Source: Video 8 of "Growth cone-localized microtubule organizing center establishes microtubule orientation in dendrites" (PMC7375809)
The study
The authors image the PVD sensory neuron in living C. elegans larvae while its first neurites grow out, and ask how microtubule orientation is set up in the dendrite. They follow microtubules, the microtubule-nucleating complex γ-TuRC and endosomes, in wild type and in motor protein mutants.

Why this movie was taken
It is part of the tests of the motor dynein. The animal carries dhc-1(or195), a temperature-sensitive mutation in dynein heavy chain; mutants were grown at 25°C for analysis. Green is GIP-2::GFP, a core γ-TuRC component tagged at its own gene; magenta labels PVD (a membrane mCherry marker in the listed strain). Single panel, with Tip (arrowhead) and Soma labelled; an unlabelled arrow marks a position along the process. Anterior is probably left, as in the figures. Green spots outside PVD are probably gut granules, unrelated to the neuron. Probably one optical plane (100x spinning disk). The printed clock runs from 0.0 to 239.2 s, about 0.8 s per distinct frame, although the methods state 200 ms intervals. No scale bar.

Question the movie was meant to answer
How do the distribution, brightness and position of GIP-2::GFP in the growing dendrite behave over time when dynein is impaired?

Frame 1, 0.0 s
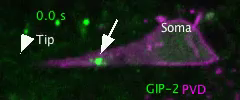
PVD is extending its first dendrite, a process that tapers from the soma toward the anterior (probably), and its γ-TuRC is concentrated in one dominant site within it. γ-TuRC templates new microtubules, so a GIP-2 cluster marks a potential nucleation centre, though GIP-2 alone does not show that microtubules are growing there. C. elegans dendrites typically end up with mostly minus-end-out microtubules. In wild-type PVD, a γ-TuRC cluster associated with RAB-11 endosomes has been reported near the growing tip, where it could send plus ends back toward the soma and advance with the growth cone.

Dynein walks toward minus ends, so it could pull such endosomes together, reposition them along microtubules, or oppose kinesin. Impairing its heavy chain tests whether the cluster stays compact, stays put and keeps pace with the tip.

At the start, GIP-2 forms a bright, compact focus about midway along the process, at the arrow, with fainter signal beside it. Reduced dynein function has therefore not abolished clustering here. The focus sits well behind the marked tip, although the distal membrane fades before the arrowhead and may leave the focal plane. The soma holds only weak, diffuse GIP-2, probably a cytosolic pool. One frame cannot tell whether the focus is moving or stalled.

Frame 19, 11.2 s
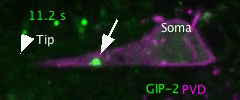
The γ-TuRC cluster holds its place in the dendrite but keeps reshaping locally. The GIP-2 focus slips slightly tipward of the arrow, yet the soma's rear edge and the granules outside PVD shift the same way, so this is mostly drift of the animal rather than transport. Relative to the cell, the cluster makes no clear net advance, and the visible distal process does not measurably lengthen.

Around the stable core, GIP-2 stretches toward the tip at 4.0 s, shows a small satellite on that side at 5.6 s, broadens at 7.2 s, then rounds up by 9.6–11.2 s. The satellite also carries PVD membrane signal, so it may be a vesicle, plausibly an endosome bearing γ-TuRC, though RAB-11 is not labelled here. Separate pieces jostling and rejoining would fit, driven by residual dynein, kinesin or tethering; small focus changes could mimic some of this.

Membrane puncta at the dendrite base move toward the soma interior, against the drift, so organelle movement has not stopped altogether.

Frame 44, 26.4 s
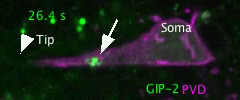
The γ-TuRC cluster shows itself to be several parts, while covering no more of the dendrite than before. The GIP-2 focus dims and looks more diffuse by 18.4 s, and by 24.0–26.4 s it resolves into separate lobes with a fainter particle on the tip side. The "stable core" of my last note is therefore better seen as a group of closely packed units, plausibly endosomes carrying γ-TuRC.

The length occupied along the dendrite does not grow, so the parts are rearranging rather than dispersing, and something still confines them, perhaps tethering, local microtubules or residual dynein. Dynein is reported to sit on these vesicles and cluster them (PMC9714909), so weakened pulling could let the parts move more freely, but this movie alone cannot assign the loosening to the mutation.

The dimming and the sudden clarity of the lobes at 26.4 s follow focus, since dendrite membrane and granules outside PVD fade and then sharpen in the same way.

The slight tipward displacement again matches drift of the soma and granules. Neither the cluster nor the visible distal process advances clearly, so there is still no sign of γ-TuRC travelling with a growing tip.

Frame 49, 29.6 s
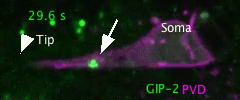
The γ-TuRC cluster pulls itself back together a little, so the loosening in my last note was reversible within seconds. At 26.4 s GIP-2 forms separate lobes with a faint particle on the tip side. The flanking pieces draw inward through 27.2–28.8 s, and by 29.6 s they form one compact, slightly lumpy focus. The step is small, because the lobes were already close together. Focus is also changing: one granule outside PVD sharpens between 27 and 30 s while the distal dendrite membrane dims. Part of the apparent compaction may therefore be a tilt or a change in depth, although the disappearance of a separate tip-side particle is harder to explain that way.

Some cohesive activity probably persists in this mutant. Residual dynein drawing γ-TuRC-bearing vesicles toward shared minus ends would fit, as would tethering between vesicles; the movie cannot separate them.

The cluster's small sideways shift matches that of the soma and granules, so it still makes no advance toward the tip. A faint GIP-2 speck shows between the cluster and soma from about 27–28 s, too weak and diffuse to call a departing particle.

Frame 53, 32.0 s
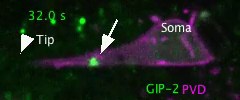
The γ-TuRC cluster stays gathered after its recompaction and neither breaks up nor travels. From 29.6 to 32.0 s GIP-2 remains one bright, compact mass, with a small bulge persisting on its soma side. This suggests that at least one unit is still only loosely merged with the rest. The cluster's slight shift is shared by the soma's lower edge and the granules outside PVD, so it is again movement of the animal. The visible distal process does not extend.

Something still holds the γ-TuRC together in this mutant, but residual dynein and passive tethering remain equally possible, and a few seconds is too short to judge stability.

At the dendrite base, one membrane punctum edges further into the soma, closing on its neighbour by more than the drift explains. Some organelle movement therefore continues while the cluster stays put, although this slow, short step could be diffusive rather than motor-driven.

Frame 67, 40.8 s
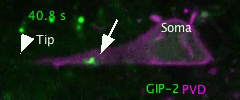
The γ-TuRC cluster comes apart again, shedding small particles toward the tip, so the gathered state of my last note lasted only a few seconds. GIP-2 elongates across the dendrite by 35.2 s as a satellite appears on its tip side. Two faint satellites lie there at 36.0 s, but by 39.2 s only hazy signal remains close to the cluster, so no sustained run is seen. The brighter satellite again carries PVD membrane signal, which strengthens the idea of vesicle-borne γ-TuRC. Brief kinesin-driven excursions, poorly opposed by weakened dynein, would fit; so would loose tethering or diffusion.

By 40.8 s the main mass is smaller, with a tail toward the tip. Material may have dispersed, but a membrane punctum at the soma's lower edge also fades, so part of the neuron may have shifted in depth. Most of the cluster's late displacement is shared by soma and granules, and the visible process does not lengthen.

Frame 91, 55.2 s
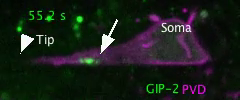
The γ-TuRC cluster rearranges and then spreads along the dendrite without leaving its place. The tipward GIP-2 tail shortens after 43.2 s. A distinct unit lies on the soma side at 45.6 s, merges with the main mass by 48.0 s, and the whole is compact at 50.4 s. That unit appears just after the neuron's membrane and the granules outside PVD sharpen abruptly at 44.0–44.8 s, so it probably came into focus rather than arriving, and the dimming at 40.8 s was probably depth rather than dispersal. Its merging comes after the step and is more likely real.

By 52.8 s the cluster has split into two units along the dendrite, and by 55.2 s it is stretched, with faint pieces at both ends. Spreading along the dendrite would fit vesicles moving on microtubules under competing residual dynein and kinesin, but loose tethering in a narrow process would look similar. Most of the final tipward shift is shared by soma and granules, and the visible process does not clearly extend.

Inside the soma's front, a membrane compartment remodels from streak to arc and ends as bright puncta nearer the dendrite, farther than drift explains.

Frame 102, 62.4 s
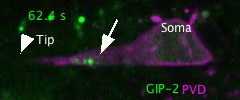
The γ-TuRC cluster now spreads along the dendrite into a row of separate units, its widest dispersal so far. From 56.8 to 59.2 s, GIP-2 draws out into a tail toward the tip while the main mass shrinks. By 60.8 s the main mass has resolved into two spots, with a fainter group ahead of them. At 62.4 s that group is separated by a gap, and one bright unit remains on the soma side.

The animal drifts the opposite way, so the leading pieces really move tipward within the cell, while the brightest unit roughly keeps its place. The brightest granule outside PVD stays sharp, so general defocus is a poor explanation. Some tail pieces carry membrane signal, again fitting γ-TuRC on vesicles. Kinesin pulling them out against weakened dynein is plausible, but so is motion along sliding or growing microtubules.

The visible dendrite does not extend, so this is redistribution rather than advance with the tip. The membrane compartment at the soma's front fades to a small punctum, possibly leaving the focal plane.

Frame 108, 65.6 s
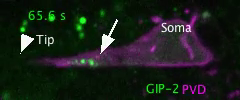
The γ-TuRC cluster continues to separate into distinct units, and the split now runs through its core. The bright soma-side unit of GIP-2 stays put once drift of the soma and granules is subtracted. Its smaller neighbour brightens from 63.2 s and moves tipward against that drift, so by 65.6 s two comparably bright units stand clearly apart. The soma-side unit stretches obliquely and briefly looks double, suggesting that it too contains more than one particle.

The leading group gathers into one spot at 63.2–64.0 s, then spreads again into faint pieces carrying membrane signal. Vesicles pulled tipward by kinesin while residual dynein or tethers hold others would fit, but diffusion or microtubule sliding could also contribute.

Granules outside PVD sharpen as the soma's membrane punctum returns as a short rod, so focus affects brightness and probably explains part of the compartment's earlier fading. It cannot easily explain the widening separation. The visible dendrite does not extend.

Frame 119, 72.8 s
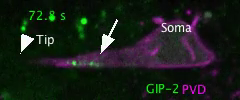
The γ-TuRC cluster has split its weight between two sites, and the brighter one is now nearer the tip. From 67.2 to 68.0 s, GIP-2 draws out from the middle unit into a nearly continuous band reaching the leading pieces. The band breaks into spots at 68.8 s, and one bright leading unit has condensed by 70.4 s. The middle unit probably ran forward and joined the faint pieces there, though the band makes the exact paths uncertain. The gap to the soma-side unit roughly doubles while the granules outside PVD drift slightly the other way, so this is real tipward redistribution.

The soma-side unit holds its place but dims by 72.8 s; fading of one granule suggests that focus contributes. Such a step fits kinesin-driven transport of γ-TuRC-bearing vesicles that weakened dynein fails to counter, with regrouping ahead showing that some clustering persists. Diffusion or microtubule sliding remains possible. The visible dendrite still does not extend.

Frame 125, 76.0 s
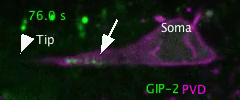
The γ-TuRC group nearer the tip loosens again, so the regrouping in my last note was as short-lived as earlier gatherings. Its compact GIP-2 focus stretches along the dendrite from 73.6 s and becomes a bar by 75.2 s, then a row of dimmer, closely spaced spots at 76.0 s. Its leading edge moves slightly tipward while the soma and granules drift the other way, so the spreading is real within the cell. The soma-side units mostly follow that drift and hold their place, with fainter pieces between the two groups.

The leading unit thus also seems to be several particles, plausibly γ-TuRC-bearing vesicles that repeatedly meet and separate. Kinesin pulling some forward against weakened dynein would fit, as would loose tethering. The brightest granule stays sharp, so general defocus is unlikely, though a single plane cannot show whether the dimming means loss of γ-TuRC. The visible dendrite does not extend.

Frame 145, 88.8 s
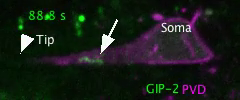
The γ-TuRC particles that had moved tipward now return toward the soma, so the earlier redistribution was a reversible excursion. The leading GIP-2 group turns back soon after 76 s, gathers into a bright focus by 80.8 s as it retreats from a small membrane swelling in the distal dendrite, and retraces its path at a pace similar to the outward run. The soma-side units do not simply wait: their row stretches further toward the soma until about 84 s. By 86.4–88.8 s both groups form one wavy, nearly continuous band. The soma and granules drift tipward through the later part of this, so these soma-ward movements are real within the cell.

If microtubules grow tipward from the main cluster, residual dynein could carry vesicles back to minus ends there. Plus-end motors on oppositely oriented microtubules, microtubule sliding or elastic tethers could do the same. The near-straight outward and return paths fit motors or sliding better than diffusion. The band stays loose rather than condensing into one focus, so regrouping is incomplete. The visible dendrite does not extend.

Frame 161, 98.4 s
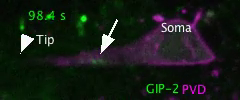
The γ-TuRC particles finish their return toward the soma, so the incomplete regrouping of my last note now goes nearly to completion. The tip-side end of the GIP-2 band draws in quickly between 88.8 and 91.2 s and more slowly to 93.6 s, leaving one bright unit beside a dimmer soma-side one. This retreat exceeds the slight soma-ward drift of the granules and soma and widens the distance from the distal membrane swelling, so it is real movement within the dendrite. The soma-side end stays roughly in place, so the cluster gathers again near its original site.

Residual dynein pulling vesicles to minus ends there would fit, as would elastic tethers or other motors on oppositely oriented microtubules.

From 95.2 s the two units stop approaching, and by 98.4 s they are a dim, diffuse patch. The distal dendrite and soma membrane puncta also fade, so a focal shift may contribute, and loss of γ-TuRC cannot be inferred. The visible dendrite does not extend.

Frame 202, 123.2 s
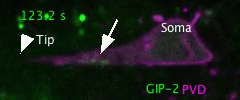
The γ-TuRC cluster stays near its usual site but does not rebuild one lasting, compact focus. The dim GIP-2 patch resolves into two units by 107.2 s and becomes a ragged group at 110.4 s. By 114.4 s its tip-side unit is a bright spot trailing a weak tail toward the soma, though much of that shift matches drift of the soma and granules. By 119.2–123.2 s only a dim row remains, with haze extending tipward.

Weak dynein-dependent gathering would fit, as would loosely tethered vesicles. Most of the late dimming is probably depth: GIP-2, the distal dendrite, the soma's rear membrane and the granules outside PVD fade together to a minimum near 119–120 s. The distal dendrite regains contrast by 123.2 s while GIP-2 stays dim, but the granules in the GIP-2 channel have not sharpened with it, so this is no evidence that γ-TuRC was lost. Bleaching could add to the decline. The dendrite shows no clear growth.

In the soma, the front membrane streak gives way to puncta nearer the dendrite, beyond drift, and the clear central area, probably the nucleus, widens that way. This could be nuclear or organelle movement, or a changed optical section.

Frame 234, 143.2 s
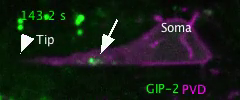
The γ-TuRC cluster gathers again near its usual site as its soma-side unit joins the tip-side one. From the dim GIP-2 row, one particle brightens by 126.4 s and two clear units stand apart at 130.4 s. The soma-side unit then moves tipward and closes the gap, while the tip-side one stays put relative to the soma and dominates by 136.0 s. At 143.2 s it is a bright spot with a weak tail toward the soma and a faint speck beyond. The approach of the two units is real gathering, which residual dynein, tethering or another motor could drive.

The brightness is a poorer guide. At 143.2 s GIP-2, the granules outside PVD, the distal dendrite and the soma's rear membrane all jump within a frame, so the final focus owes much of its intensity to a shift in depth. The recovery shows that γ-TuRC had not been lost from the site or bleached away, but not how much of the earlier dimming was bleaching. The visible dendrite reaches farther toward the marked tip at the same step, so growth is not established.

In the soma's front, a membrane punctum moves deeper into the cell body against the slight drift, so organelle motion continues, by motors or with shifting neighbours.

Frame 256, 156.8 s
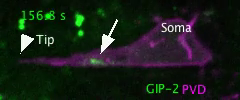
The γ-TuRC cluster loosens and sends small pieces out along the dendrite in both directions, so the compact state of my last note was brief. GIP-2 resolves into two touching units by 145.6 s, which stay together as a short bar to about 150 s. It then dims, and between 150 and 156 s faint pieces spread tipward and toward the soma, leaving a ragged row by 154.4 s. The farthest soma-side piece carries membrane signal, again fitting γ-TuRC on vesicles. At 156.8 s a brighter core is back, with a tail toward the soma. Spreading both ways from a core that keeps its place fits opposing motors, microtubules of both orientations or loosely tethered vesicles better than one-way transport.

Granules outside PVD brighten in steps between 143 and 152 s while the soma's upper projections fade, so the plane has shifted and the dimming need not mean γ-TuRC loss. The same shift could explain why the distal dendrite now shows nearer the marked tip; growth is not established.

In the soma's front, the membrane punctum creeps back toward the dendrite and trails a thin arm, reversing its earlier inward step.

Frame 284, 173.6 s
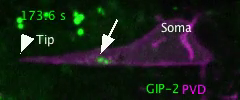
A γ-TuRC particle leaves the cluster and runs toward the soma, while the cluster itself creeps the same way. At 157.6 s a small GIP-2 particle stands clear of the row's soma side. By 161.6 s it has moved roughly one more cluster length toward the soma, only a small part of which is drift. It pauses in the dendrite base, turns back toward the cluster after about 170 s and fades by 173 s. It carries membrane signal along the way, so it is plausibly a vesicle bearing γ-TuRC. The direct run, pause and reversal suggest motors: kinesin would drive the outward leg on microtubules growing from the cluster toward the soma, dynein on the opposite orientation, and the movie does not report which.

The cluster meanwhile changes from a bright core with a tail into a broad patch by 159.2 s and a ragged row by 162.4 s. From 168.0 s two units stand side by side, and the tip-side one keeps edging toward the soma, more than the soma or granules shift. Residual dynein, recoil of tethers or microtubule sliding could pull it. A membrane punctum stays beside the soma-side unit and at times overlaps it.

The distal swelling fades and the dendrite's outline smooths into an even taper, perhaps partly through focus, while the visible tip does not advance.

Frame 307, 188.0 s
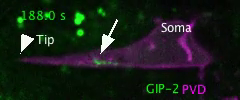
The γ-TuRC cluster spreads in both directions along the dendrite, undoing the contraction of my last note. The two GIP-2 units touch as a short bar at 176.0 s. From 178.4 s faint signal extends toward the soma, with a separate particle at 180.8 s, while the core holds its place. By 188.0 s the core has thinned into an uneven row. Its soma-side end has extended against the neuron's slight tipward drift, and its tip-side end has moved farther than that drift. The brightest granules stay sharp, so defocus alone is an unlikely cause.

Opposing motors pulling γ-TuRC-bearing vesicles along microtubules, with dynein too weak to keep them gathered, would fit; so would diffusion on loose tethers. The visible dendrite does not lengthen.

In the soma's front, the membrane compartment changes from a streak to a small ring by about 180 s, then to a punctum slightly nearer the dendrite. Faint GIP-2 flickers beside it at 178–183 s, too weak to establish recruitment. A tubular or vesicular organelle changing shape, or turning through the optical plane, would look like this.

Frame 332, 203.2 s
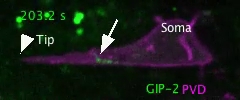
The γ-TuRC cluster stays a loose row of units at its usual site, and its tip-side end draws back slightly toward the soma. The GIP-2 row separates into two groups by 192.8 s and about three spots at 198.4 s, then closes up by 200.8–203.2 s without forming a bright focus. The soma barely shifts and the granules drift tipward, so the small retreat is real. Weak dynein-driven gathering would fit, as would tethers or diffusion.

From 200.8 s a faint GIP-2 strand reaches obliquely from the tip-side unit across the dendrite, toward a small membrane bulge on the opposite edge at 203.2 s. A vesicle or tubule carrying γ-TuRC may be moving sideways, but a granule outside PVD dims as the soma's upper projections sharpen, so a changing focal plane could reveal both strand and bulge. The visible dendrite does not lengthen.

In the soma's front, the membrane punctum elongates, becomes angular and rounds up again slightly nearer the dendrite, continuing its back-and-forth remodelling.

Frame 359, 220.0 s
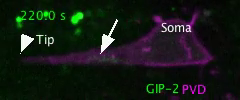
The γ-TuRC row first shortens from its tip side, then breaks into a dim haze, so the cluster still fails to hold a compact state. The tip-side end of GIP-2 draws toward the soma by 208.8 s, mostly against the granules' tipward drift, and the oblique strand disappears without a particle completing a crossing. Through 217.6 s the shortened row stays in place as a narrow band. Residual dynein gathering vesicles would fit, as would recoiling tethers.

By 220.0 s only faint specks remain, with haze reaching tipward. The soma's rear membrane streak also breaks up and the distal dendrite fades, so a focal shift probably contributes and γ-TuRC loss cannot be inferred. The visible dendrite does not lengthen.

In the soma's front, the membrane punctum moves toward the dendrite until about 211 s, beyond any shift of the soma, changing from a compact spot to a cup and then a streak before stalling as a short bar. Organelle movement and remodelling therefore continue.

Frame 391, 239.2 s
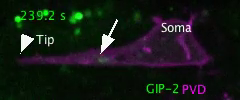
The γ-TuRC cluster regathers once more and slides back toward the tip, which makes lasting loss at 220.0 s unlikely. GIP-2 resolves into a row by 222.4 s and two units by 226.4 s, which close into a short bar by 232.8 s. At 239.2 s one compact but dim patch remains at the arrow. Through this the mass shifts tipward past a membrane punctum beside it that hardly moves, so the movement is real, though the patch still lies nearer the soma than at the start once drift is subtracted. Motors or tethers could gather and carry it; a granule outside PVD dims and the soma's upper projections fade and return, so focus also varies.

The visible dendrite now ends slightly beyond the arrowhead, farther than the soma's drift. A little growth is possible, but the focal changes prevent a firm claim.

In the soma's front, the membrane punctum creeps toward the dendrite until about 232.8 s, then returns faster, as motor-driven or jostled organelles might.

Over four minutes, γ-TuRC in this mutant repeatedly loosens and regroups, with reversible excursions but no sustained advance with the tip. In the study's wild-type movie the cluster also splits and regroups, but inside the growth cone, and it ends nearer the leading edge. Splitting alone is therefore not evidence of lost dynein function.

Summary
Γ-TuRC seeds microtubules, so its position in the growing PVD dendrite could help set their orientation. In this dynein mutant it begins as one compact GIP-2 focus midway along the process (0.0 s), then behaves as several loosely held units, some with membrane signal and plausibly on vesicles. For the first 50 s they rearrange in place. From about 50–60 s units run tipward, turn back near 76 s and rejoin by 91–98 s, an excursion of about two cluster lengths each way. Two units converge at 125–140 s. A small particle runs toward the soma at 157–162 s, pauses and turns back by 172 s. From about 150 s the cluster itself creeps soma-ward, breaks into rows (188–217 s) and haze (220.0 s), then slides partly back tipward as a dim patch (239.2 s), still about one cluster length nearer the soma than at the start. Residual dynein, kinesin and tethering could all contribute. The visible dendrite reaches farther distally by the end, but mostly where the focal plane shifts, so growth is unproven. In the soma, membrane compartments keep remodelling.

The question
Partly. GIP-2 still clusters when dynein is impaired, but the cluster loosens and regroups, makes reversible excursions both ways, and shows no sustained advance with the tip; its final position is soma-ward. Brightness is hard to read: GIP-2, granules and membrane jump together at several times (26.4, 44–45, 63–64, 123–124, 143.2 s), so focus explains much of the fluctuation. The soma's diffuse GIP-2 signal falls steadily to about a quarter without comparable recovery, so bleaching probably adds to the long-term decline. In the study's wild-type movie (Video 6) the cluster also splits and regroups, but within the growth cone, and it moves nearer the leading edge. Dynein is reported to cluster these vesicles (PMC9714909). The clearest contrast here is therefore position and lack of advance, more than splitting itself; with one animal in one plane for each, it cannot be assigned firmly to lost dynein function.

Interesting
1. γ-TuRC units regroup in the same part of the dendrite after the 50–98 s excursion, although that site later creeps soma-ward. A local anchor or a focus of minus ends could hold them. The return is clear, an anchor speculative. Imaging GIP-2 with RAB-11 and a minus-end marker, then severing microtubules there by laser, would test it.

2. Excursions reverse in both directions. Tipward units turn back near 76 s beside a small membrane swelling, and the soma-ward particle of 157–172 s turns back in the dendrite base. Tracks may end there, or motors may switch. The paths are visible, but the swelling's role is a guess. EBP-2 comets and an organelle marker, imaged in volume, could show microtubule orientation on each side and whether reversals recur there.

3. A membrane compartment at the soma's front alternates between streak, ring and punctum and moves both ways (123–239 s). It may be an endosomal or Golgi-related organelle. The changes are clear, but rotation through the plane could explain some. Organelle markers, fast z-stacks and wild-type controls would identify it and test whether dynein affects its motion.

